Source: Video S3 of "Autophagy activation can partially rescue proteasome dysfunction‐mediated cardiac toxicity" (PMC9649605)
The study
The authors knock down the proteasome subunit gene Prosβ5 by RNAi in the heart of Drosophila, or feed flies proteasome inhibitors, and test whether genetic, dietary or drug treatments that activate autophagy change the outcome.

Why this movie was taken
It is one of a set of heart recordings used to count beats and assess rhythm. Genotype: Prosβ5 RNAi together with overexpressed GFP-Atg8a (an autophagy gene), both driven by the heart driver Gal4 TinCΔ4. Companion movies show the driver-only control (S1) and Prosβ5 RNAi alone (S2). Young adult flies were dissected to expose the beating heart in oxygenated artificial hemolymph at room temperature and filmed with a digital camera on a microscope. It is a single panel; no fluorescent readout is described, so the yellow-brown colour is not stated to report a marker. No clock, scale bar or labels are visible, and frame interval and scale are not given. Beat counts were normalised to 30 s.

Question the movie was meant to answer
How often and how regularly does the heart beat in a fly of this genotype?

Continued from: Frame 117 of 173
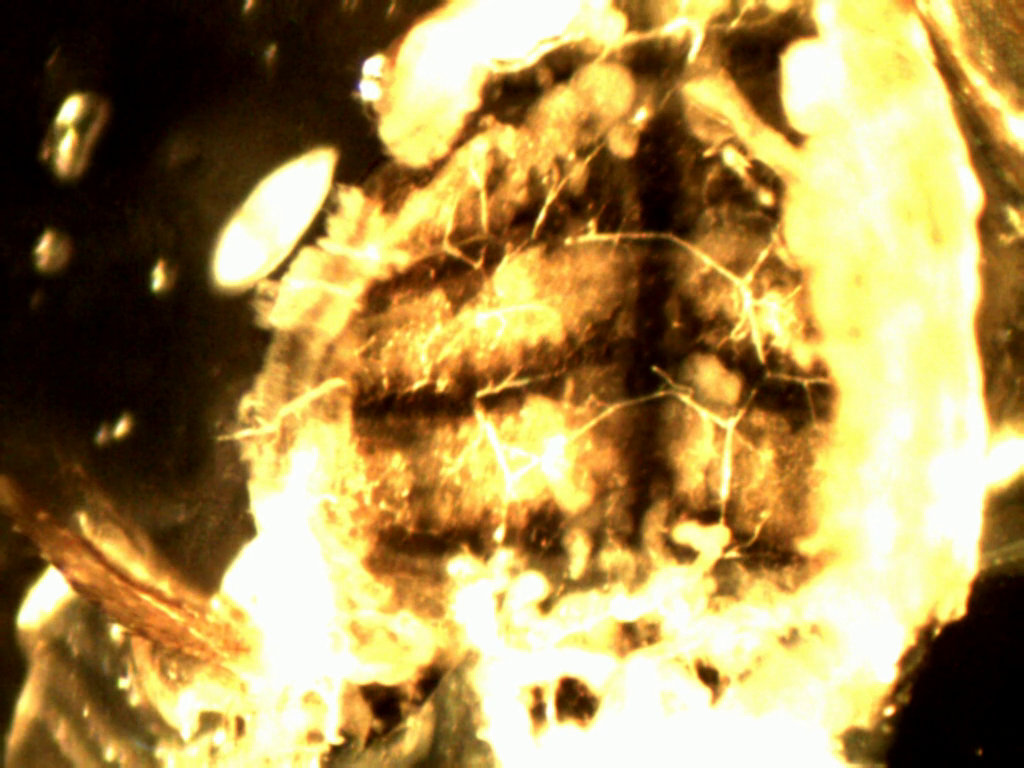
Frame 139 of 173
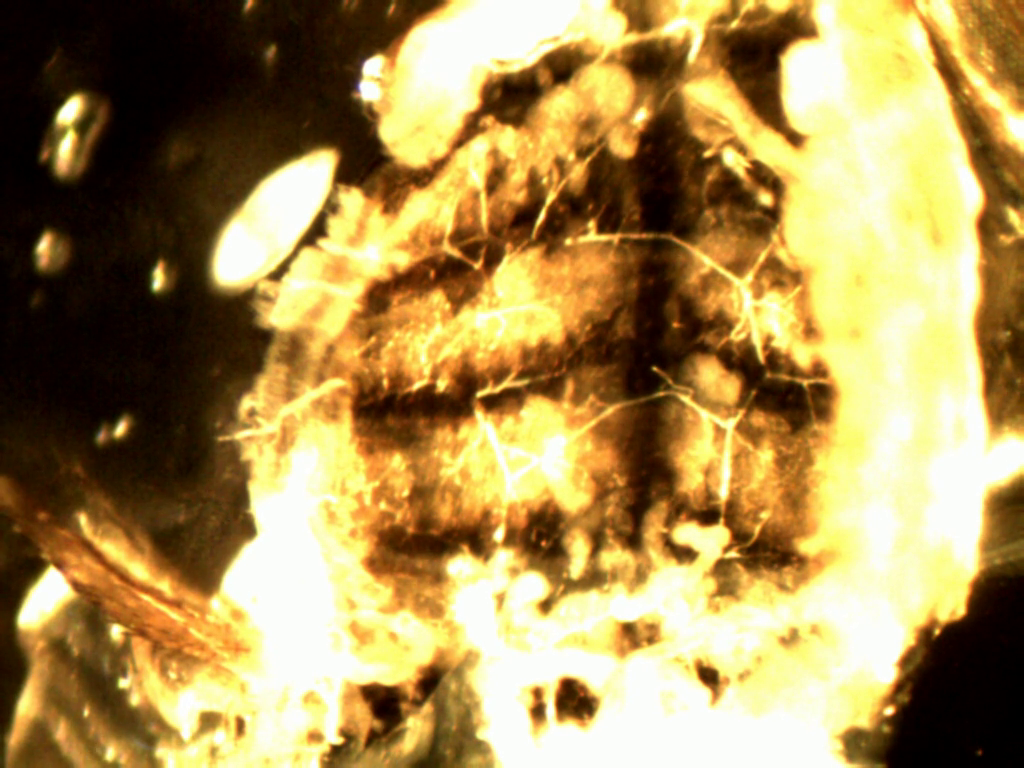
The heart beats steadily through this interval, and some contractions now travel the other way. It narrows at about frames 118, 120, 123–124, 127, 130–131, 134 and 136–137, seven beats averaging a little over three frames apart. The strip is back in diastole at 139.

In earlier beats that spanned two frames, the end nearer the egg generally narrowed first. Here the far end leads at 123 and 130, and the egg-side end follows one frame later. By 136–137 the egg-side end leads again. Adult Drosophila hearts are known to reverse their direction of flow periodically, and their valves permit both directions [PMC11925464]. A second pacemaker region near the far end has probably captured some beats, perhaps in competition with the first. The change follows the disturbance of the preparation, so mechanical or fluid stimulation could have contributed, but timing alone does not show that.

Switching between leading ends is therefore not by itself evidence of damage from Prosβ5 loss, and nothing here separates the effect of Atg8a from normal behaviour.

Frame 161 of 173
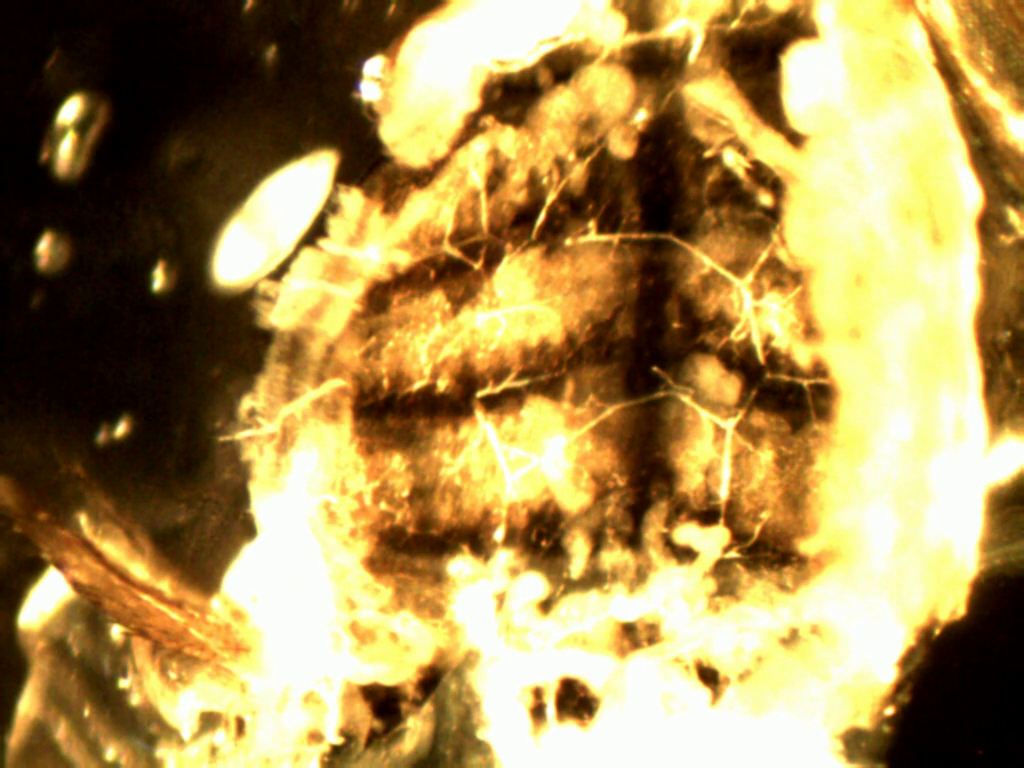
The heart holds an even beat, contracting at about frames 140, 142, 145–146, 149, 152, 155–156 and 158–159. The spacing stays between about two and four frames with no long gap, so this stretch is steadier than the one around frames 45–100. Between beats the strip returns to the same wide, dark state, as it has at 161, so relaxation appears complete between contractions.

The far end of the tube leads in the beats where the order is clearest: at 145, 155 and 158 it narrows while the end nearer the egg is at rest, and the egg-side end follows in the next frame. The pacemaker region near the far end is therefore probably driving much of this stretch. Neighbouring beats in which both ends appear together do not reveal an order.

The brief contraction at 140 looks shallow, but a frame taken at the start or end of a normal contraction would look the same, so it is not evidence of weak muscle. Prosβ5-depleted cardiomyocytes with added Atg8a are beating regularly here as far as the frames can show.

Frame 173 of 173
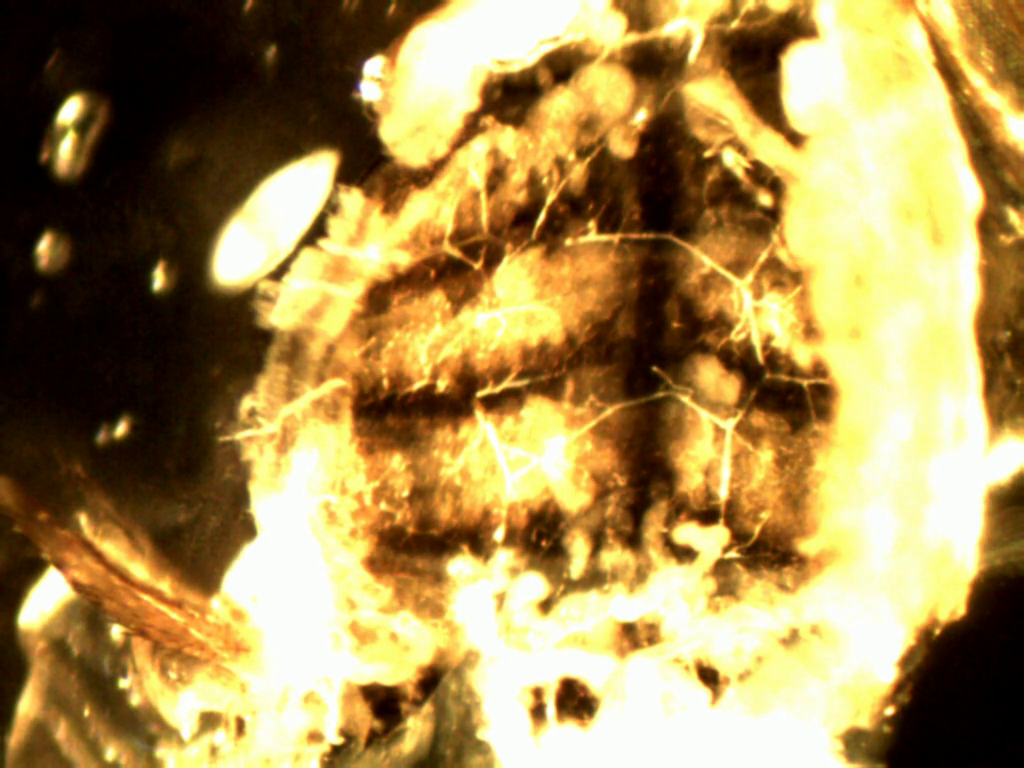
The heart is still beating as the recording ends. It contracts at about frames 162, 165, 168–169 and 172 and is relaxed in the last frame, keeping the spacing of three to four frames. In each full contraction the flanking bands close in by about a sixth, as they did at the start, so contraction amplitude has not visibly declined.

The leading end still varies. At 165 the far end is fully narrowed while the end nearer the egg hardly moves, whereas at 168–169 the egg-side end leads and the far end follows. Two pacemaker regions probably still share control of the tube, as hearts that can reverse their beat would allow.

The regular spacing, maintained amplitude and complete reopening argue against arrest or failing contraction in this fly over the period filmed. They do not show that autophagy is responsible: that needs the driver-only and Prosβ5-only hearts, more flies, and a time scale to turn beats per frame into a rate.

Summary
The fly heart is a myogenic tube: pacemaker activity spreads through its cardiomyocytes, calcium shortens circular myofibrils, and the tube then relaxes and refills. Here TinCΔ4 drives Prosβ5 knockdown, which should impair protein breakdown, and extra Atg8a, which may support autophagy instead.

The heart beats throughout the movie. The dark dorsal midline strip narrows and pales about every three frames, while tissue on both flanks moves inward; pale bands beside the tube draw together by about 17% in full contractions. Each contraction lasts one frame, rarely two, so widely spaced frames miss most beats. Spacing is fairly even up to frame 45, more uneven to about 103, with weak narrowings at 49 and 53, and even again from 118 to 173. Contractions led from the end nearer the egg in the early beats whose order is visible; from 123 the far end led several. The whole preparation shifted and the focus changed at about 103–118, without stopping the beat. Times are frame numbers only.

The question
The heart contracts about 52 times in 173 frames, 46 of them clearly and the rest partial or faint. Mean spacing is 3.3 frames, ranging from about 2 to 5.5. No frame interval is given, so this cannot be normalised to 30 s. Young wild-type semi-intact hearts typically beat regularly at 1–3 Hz [PMC5459509].

Rhythm is fairly regular in the first 45 frames (3.2 ± 0.4 frames) and the last 55 (3.2 ± 0.4), but less so between frames 45 and 103 (3.7 ± 1.1). A one-frame difference can be sampling, and some long gaps may hide brief contractions between exposures. No arrest is seen. In the companion Prosβ5-only movie, the contracting midline region rests for about 37 frames at the start and 68 frames later, with beating after each rest; this heart shows no comparable pause. The driver-only heart beats without such a pause. One fly of each genotype fits a benefit of Atg8a but cannot establish it.

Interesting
1. The contraction wave changes direction. The egg-side end leads at frames 27–28, 66–67 and 81–82; the far end leads at 123–124, 130–131, 145–146 and 155–156, with the egg-side end leading again at 136–137 and 168–169. Adult flies are known to reverse their heart flow [PMC11925464], so two pacemaker regions probably compete. Confidence is high for the order in these beats and moderate for the cause. Faster filming with a cardiac calcium reporter would test it.

2. Beating becomes uneven at about frames 45–103. Pacemaker slowing, failed conduction or beats lost between exposures could explain it, and confidence in true irregularity is low. Faster recording with electrical recording would separate these.

3. The carcass, egg and free particles slide together at about frames 103–118 and stay displaced. The dorsal wall sharpens while the pale strand outside the body wall blurs and looks broader. A nudge and refocus explain all of this better than muscle activity in the strand, with fairly high confidence. Whether that disturbance prompted the later change in wave direction is unknown; a deliberate gentle tap during filming would test it.

